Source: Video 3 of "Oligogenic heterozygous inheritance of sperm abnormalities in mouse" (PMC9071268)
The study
The authors cross mouse lines carrying truncating mutations in four genes linked to multiple morphological anomalies of the sperm flagellum (Cfap43, Cfap44, Armc2, Ccdc146). They compare sperm form, sperm movement and fertility in males carrying none to four heterozygous mutations.

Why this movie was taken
It is one of five representative recordings (wild type, then one to four heterozygous mutations) from a Computer Assisted Sperm Analysis (CASA) device. This one shows living sperm from a mouse with two heterozygous mutations, most likely Cfap43 and Cfap44, the main double combination; the caption does not name the genes. Sperm were taken from the cauda epididymis of a 10-12-week-old male, allowed to swim for 10 min in M2 medium, and recorded at 37 °C in a 100 µm deep Leja chamber. Single greyscale panel, no fluorescent marker described; sperm appear bright on dark. The blue rectangle is not explained. The stated CASA setting is 60 Hz, 45 frames; the file has 19 frames, so its real frame interval is uncertain. No scale bar or clock.

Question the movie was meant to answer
How do sperm from a male of this genotype move, in terms of the share that are motile and their speed and path?

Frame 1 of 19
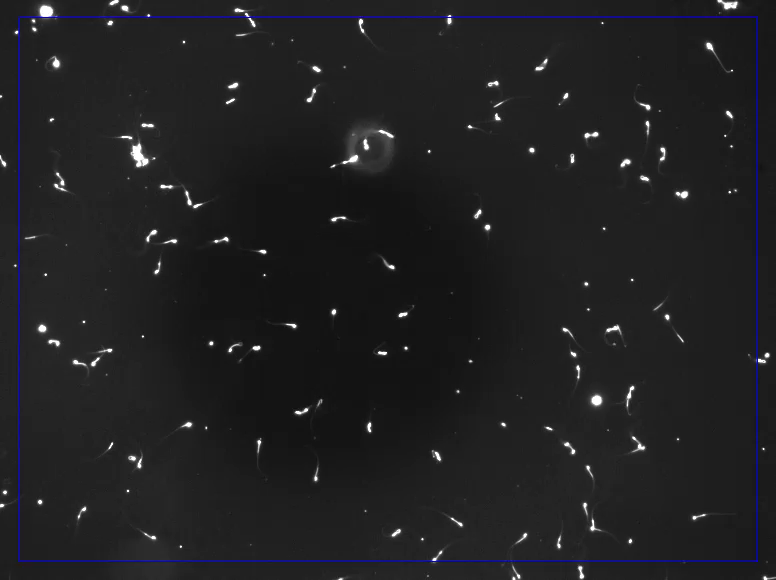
These are free-swimming mouse sperm, each a head carrying the paternal genome, a midpiece packed with mitochondria, and a long flagellum. Inside the flagellum, dynein motors slide the nine outer microtubule doublets of the axoneme against one another. Regulated switching between the two sides turns that sliding into a bending wave that pushes the head forward. In ciliates, Fap43 and Fap44 form a complex beside the two-headed inner-arm dynein, possibly its tether to the doublet (PMC6208767). In mice, losing both copies of Cfap43 gives short, thick, coiled, immotile flagella, whereas losing both copies of Cfap44 leaves length normal but deforms the midpiece and nearly abolishes movement (PMC5814398). This male, probably heterozygous for both, keeps one working copy of each, so the test is whether reduced dosage weakens swimming; impaired progressive motility has been reported in Cfap43 heterozygotes (PMC5814398). M2 should support ordinary activated swimming rather than capacitation.

Many cells have clearly built a flagellum: tails trail as long, gently curved filaments, while others are sharply bent or looped back near the head. The sperm are mostly separate and point in all directions, apart from one small clump. Tails that look missing or short may simply leave the focal plane of the deep chamber, so they are not evidence of malformation. A bent tail could be mid-beat or fixed in shape; motility, speed and path must await later frames.

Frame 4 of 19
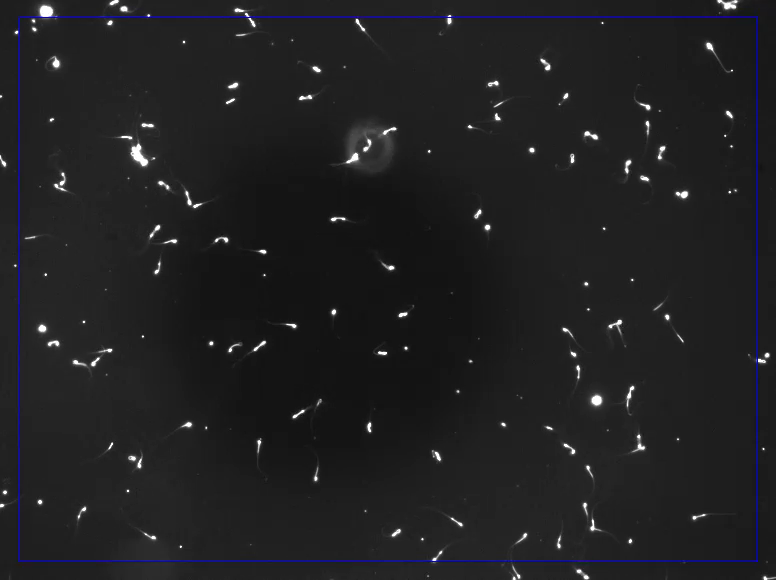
A minority of the sperm are actively beating, while most hold their pose. Because small particles around them stay put, the movements are driven by the cells' own flagella rather than by flow. Several heads swing widely while moving no more than about a head length: one pivots through roughly a right angle, another swings from upright to nearly level, and one midpiece goes from fairly straight to arched. This is what dynein-driven bending near the head should do, since the flagellum's side force turns the head back against it. These axonemes can therefore still generate bends, and some of the bent tails in the first frame were mid-beat.

Many other tails, curved or looped, keep the same shape throughout, so those cells look immotile over this interval. They may be dead, stuck to the glass or lacking an effective beat; genotype cannot be blamed without the wild-type comparison. The interval may span only a fraction of a beat or a few beats, too short to judge speed or path.

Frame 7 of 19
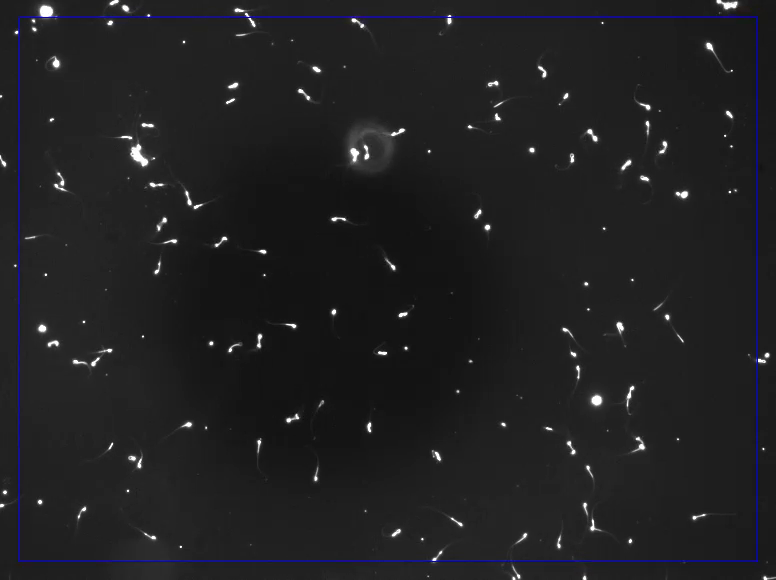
The active sperm are reshaping the flagellum from frame to frame, and about ten of them are also carrying their heads forward, the quickest by about a head length or slightly more, as expected if dynein sliding is being converted into propulsive bends. One sperm beside a tightly curled, motionless cell goes from nearly straight to strongly bent at once, and then stands roughly upright. Another's arched midpiece flattens and tilts around a head that hardly moves. A third tips one way and then the other while shifting slightly, which suggests that bending alternates between the two sides of the axoneme rather than locking on one.

How strong this propulsion is depends on the unknown frame interval. Mouse sperm outside capacitating conditions beat at roughly 3 to 9 Hz (PMC2991337, PMC4354980), a cycle of about 110 to 330 ms. If frames were 1/60 s apart, this interval would last only 50 ms; large reversals of bend within it would be fast, so the true interval is probably longer. The active cells are largely those seen earlier. The looped and gently curved tails remain unchanged, strengthening the case that they are immotile, although a slow beat is not excluded. Why they are still remains unresolved.

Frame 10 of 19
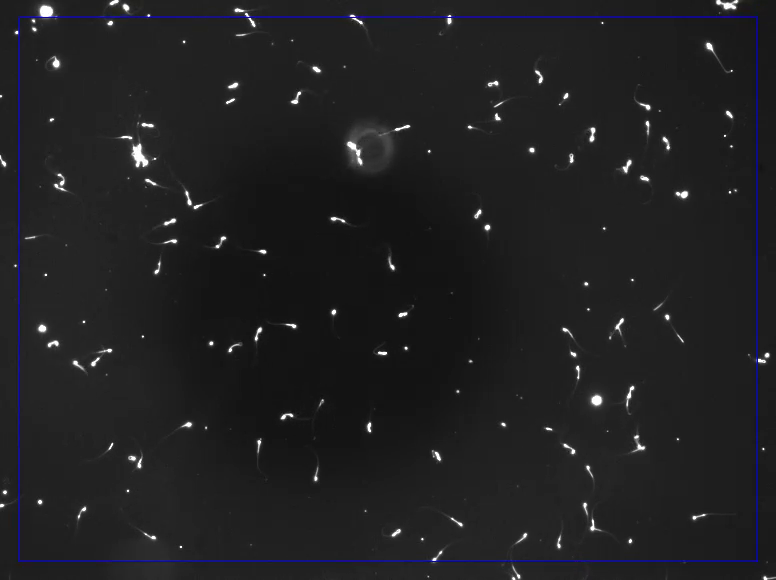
The active flagella are beating rhythmically. Several sperm return to nearly the same posture every second frame: one near the center alternates between a straight and a hooked shape, and another below it between a flattened and an arched midpiece. A third returns after about three frames. Such recovery fits dynein activity switching between opposing sides of the axoneme, although undersampling could hide extra cycles.

A two-frame cycle at 1/60 s per frame would mean 30 Hz, several times the 3 to 9 Hz measured in non-capacitated mouse sperm (PMC2991337, PMC4354980). The true interval is therefore probably longer.

Progress divides the active cells. About ten keep stepping along the headings they already had, the quickest by roughly a head length again, and the fastest has now covered several head lengths since the first frame. The sperm beside the curled, motionless cell is among them, and another advances while its head swings through roughly a right angle. By contrast, the straight-to-hooked cell ends up almost where it began, perhaps held at the surface. Most others remain still, so vigorous bending yields progression in some cells but not all.

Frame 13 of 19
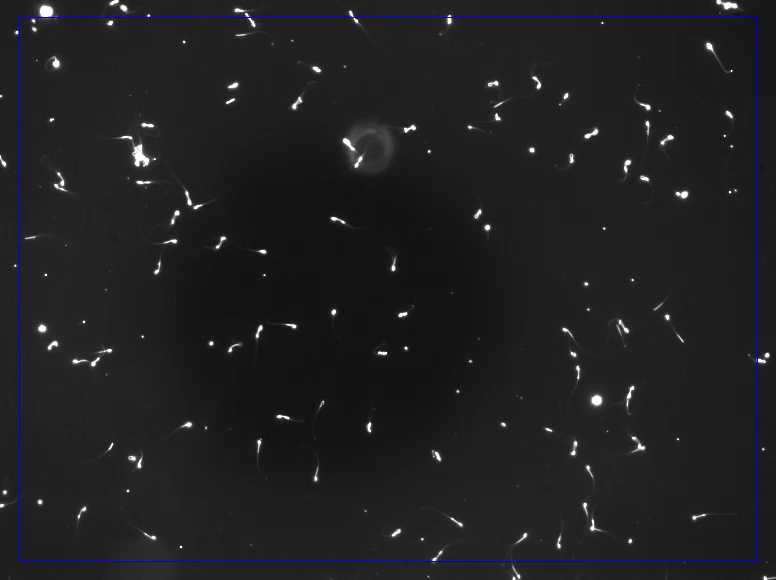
Beating continues in largely the same subset of sperm, split between cells that travel and cells that turn in place. The steady swimmers hold their headings, and the quickest gain roughly a head length or more again, including the lower sperm beside the ring and two heading past the small clump. The sperm on the far side of the pair of immotile looped cells swings steadily one way, from upright to nearly level, continuing a turn in the same sense since the first frame without leaving its spot. In other work, mouse sperm lightly stuck at the base of the head spin like this when they cannot roll, and free non-rolling sperm circle (PMC4354980); the tight turn here favors attachment but does not prove it. Lower down, another head sweeps through about a right angle or more and its own tail swings round behind it; the fixed filament it crosses belongs to a motionless neighbor.

Rhythms differ between cells. One sperm alternates between an oblique and a hooked posture on successive frames, and another regains its curved midpiece after three. The flattened-to-arched cell I described as repeating every second frame now stays mostly flattened and creeps forward, so that cycle was not regular, and sparse sampling may distort apparent rhythms.

Axonemal motors clearly work in these cells, and in about half of them they sustain progression; most neighbors remain motionless.

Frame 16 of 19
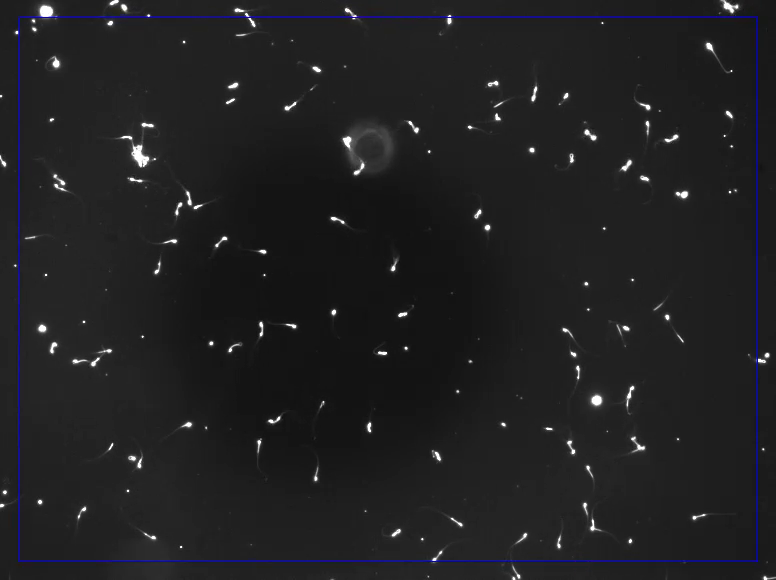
One sperm now makes the case for attachment at the glass. The cell near the middle of the field keeps its head almost fixed while its flagellum swings from curved to straight, bends again and then blurs, probably moving during the exposure. Its dynein motors are working, so its lack of travel probably reflects a stuck head rather than a failed axoneme.

Other active cells turn bending into advance. The sperm beside the out-of-focus ring goes from straight to arched, nearly straight, then bent the other way, moving forward by about half a head length. The flattened cell lower down gains about a head length and arches again, so its bending had not stopped. Another unfolds from a hook into a long, nearly straight tail, showing that its flagellum is not fixed in a bend, and travels about a head length as it does so. The two sperm that have been swimming past the small clump also each gain about a head length or slightly less.

Most neighbors remain still. The active minority therefore shows working axonemes and, in about half of its members, steady forward swimming; without the wild type, neither the still majority nor the swimmers can be tied to genotype.

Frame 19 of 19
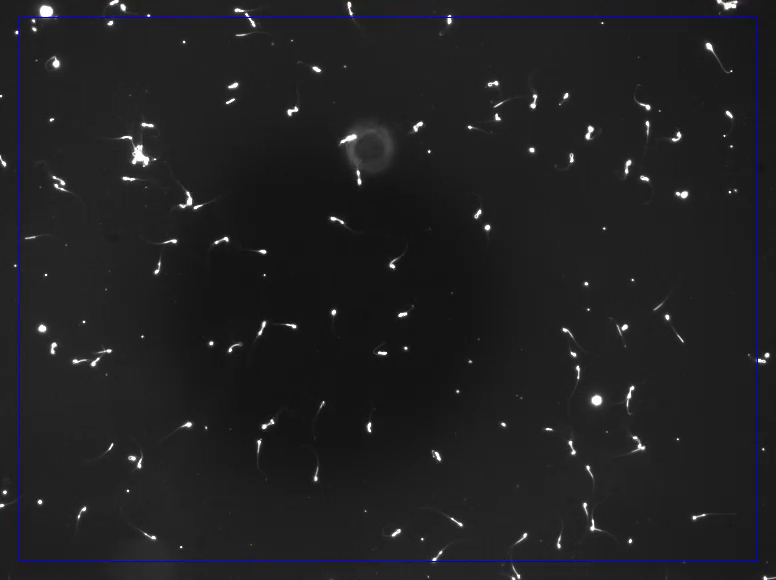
The swimmers keep gaining ground to the end while the tethered-looking cells keep bending in place, so the active minority has stayed in two groups. The sperm that had unfolded into a long, straight tail hooks again at once, straightens partly, then hooks more tightly, while its head shifts by only about half a head length. The mid-field cell with the fixed head straightens, curves and finally kinks sharply behind the head, strengthening the case that it is tethered rather than paralyzed.

The flattened cell lower down straightens, rebends and gains about a head length, and the sperm just below the ring straightens and creeps forward. One of the fastest swimmers, which has covered several head lengths since the first frame, runs up against a pair of motionless cells and turns sharply there, showing how contact with other cells can redirect a sperm. One arched sperm beside a tethered-looking neighbor barely turns and keeps its bend, so its beat, if any, is weak.

Overall, the axonemes of a minority bend repeatedly, about half of those cells progress by several head lengths over the movie, and most sperm stay still. Speed in absolute units cannot be stated without scale and timing, and any effect of gene dosage needs the wild-type and other genotype recordings.

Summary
Mouse sperm swim when dynein motors slide the axoneme's microtubule doublets and regulated switching turns that sliding into alternating bends. Work in ciliates places the CFAP43 and CFAP44 counterparts beside an inner-arm dynein, possibly as its tether (PMC6208767). In this male, some sperm repeatedly bend and straighten from frame 1 to frame 19, so their axonemes work.

About ten sperm, including several around the out-of-focus ring and one lower in the field, build small steps into net advances of several head lengths, comparable to a visible tail. Others beat or turn with little travel: the mid-field cell keeps its head nearly fixed throughout, and another spins steadily in one direction on the spot. Most sperm hold position and shape throughout.

At 60 Hz the movie would last 0.3 s. If the 19 frames instead sample the stated 0.75 s acquisition, the interval is about 42 ms. That fits the beat of 3–9 Hz measured in non-capacitated mouse sperm (PMC2991337, PMC4354980) better, but it is a guess.

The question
The movie answers this partly. Of about 80–85 sperm, roughly a quarter to a third move and about half of those progress, so about one sperm in eight swims forward. Progressive cells follow slightly curved or nearly straight average paths while their heads swing from side to side; other active cells turn in place. Speed in µm/s cannot be given without scale and timing, and so short a sequence may miss slow swimmers.

The companion wild-type recording, tracked the same way, has about a third of its sperm progressing (29–33, against 9–10 here, from similar numbers of cells). Yet its progressive cells cover about the same distance per frame. In these two fields the difference is therefore in how many cells swim, not in how fast the swimmers go. The one-, three- and four-mutation recordings also have only about one in ten progressing, so these single fields show no clear step-by-step dose effect. Reduced progressive motility was reported before in *Cfap43* heterozygotes (PMC5814398). One field per genotype cannot separate genotype from male, handling or choice of field; replicate males are needed.

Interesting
1. Sperm largely divide into beating and motionless cells, with few obvious intermediates. Death or handling is the simplest explanation. Incomplete sharing of gene products between haploid spermatids, leaving allele-dependent differences, is speculative. I am fairly sure of the split, not its cause. Viability staining, then genotyping sorted motile and immotile sperm, would test this.

2. The mid-field sperm beats around a nearly fixed head, and another spins on the spot, as mouse sperm lightly stuck at the base of the head do (PMC4354980). Adhesion may therefore make some competent cells score as non-progressive. I am fairly confident of tethering in the first cell, less so in the spinning one, which could be circling freely without rolling. Recording in non-stick chambers, with focus at and away from the glass, would test it.

3. Several motionless sperm keep looped or sharply bent tails. These could reflect axonemal defects, incomplete epididymal maturation, retained cytoplasmic droplets or osmotic damage. The fixed shapes are clear, but the cause is unknown. Staining droplets, varying osmolarity, and electron microscopy of axonemes alongside wild-type littermates would separate these possibilities.

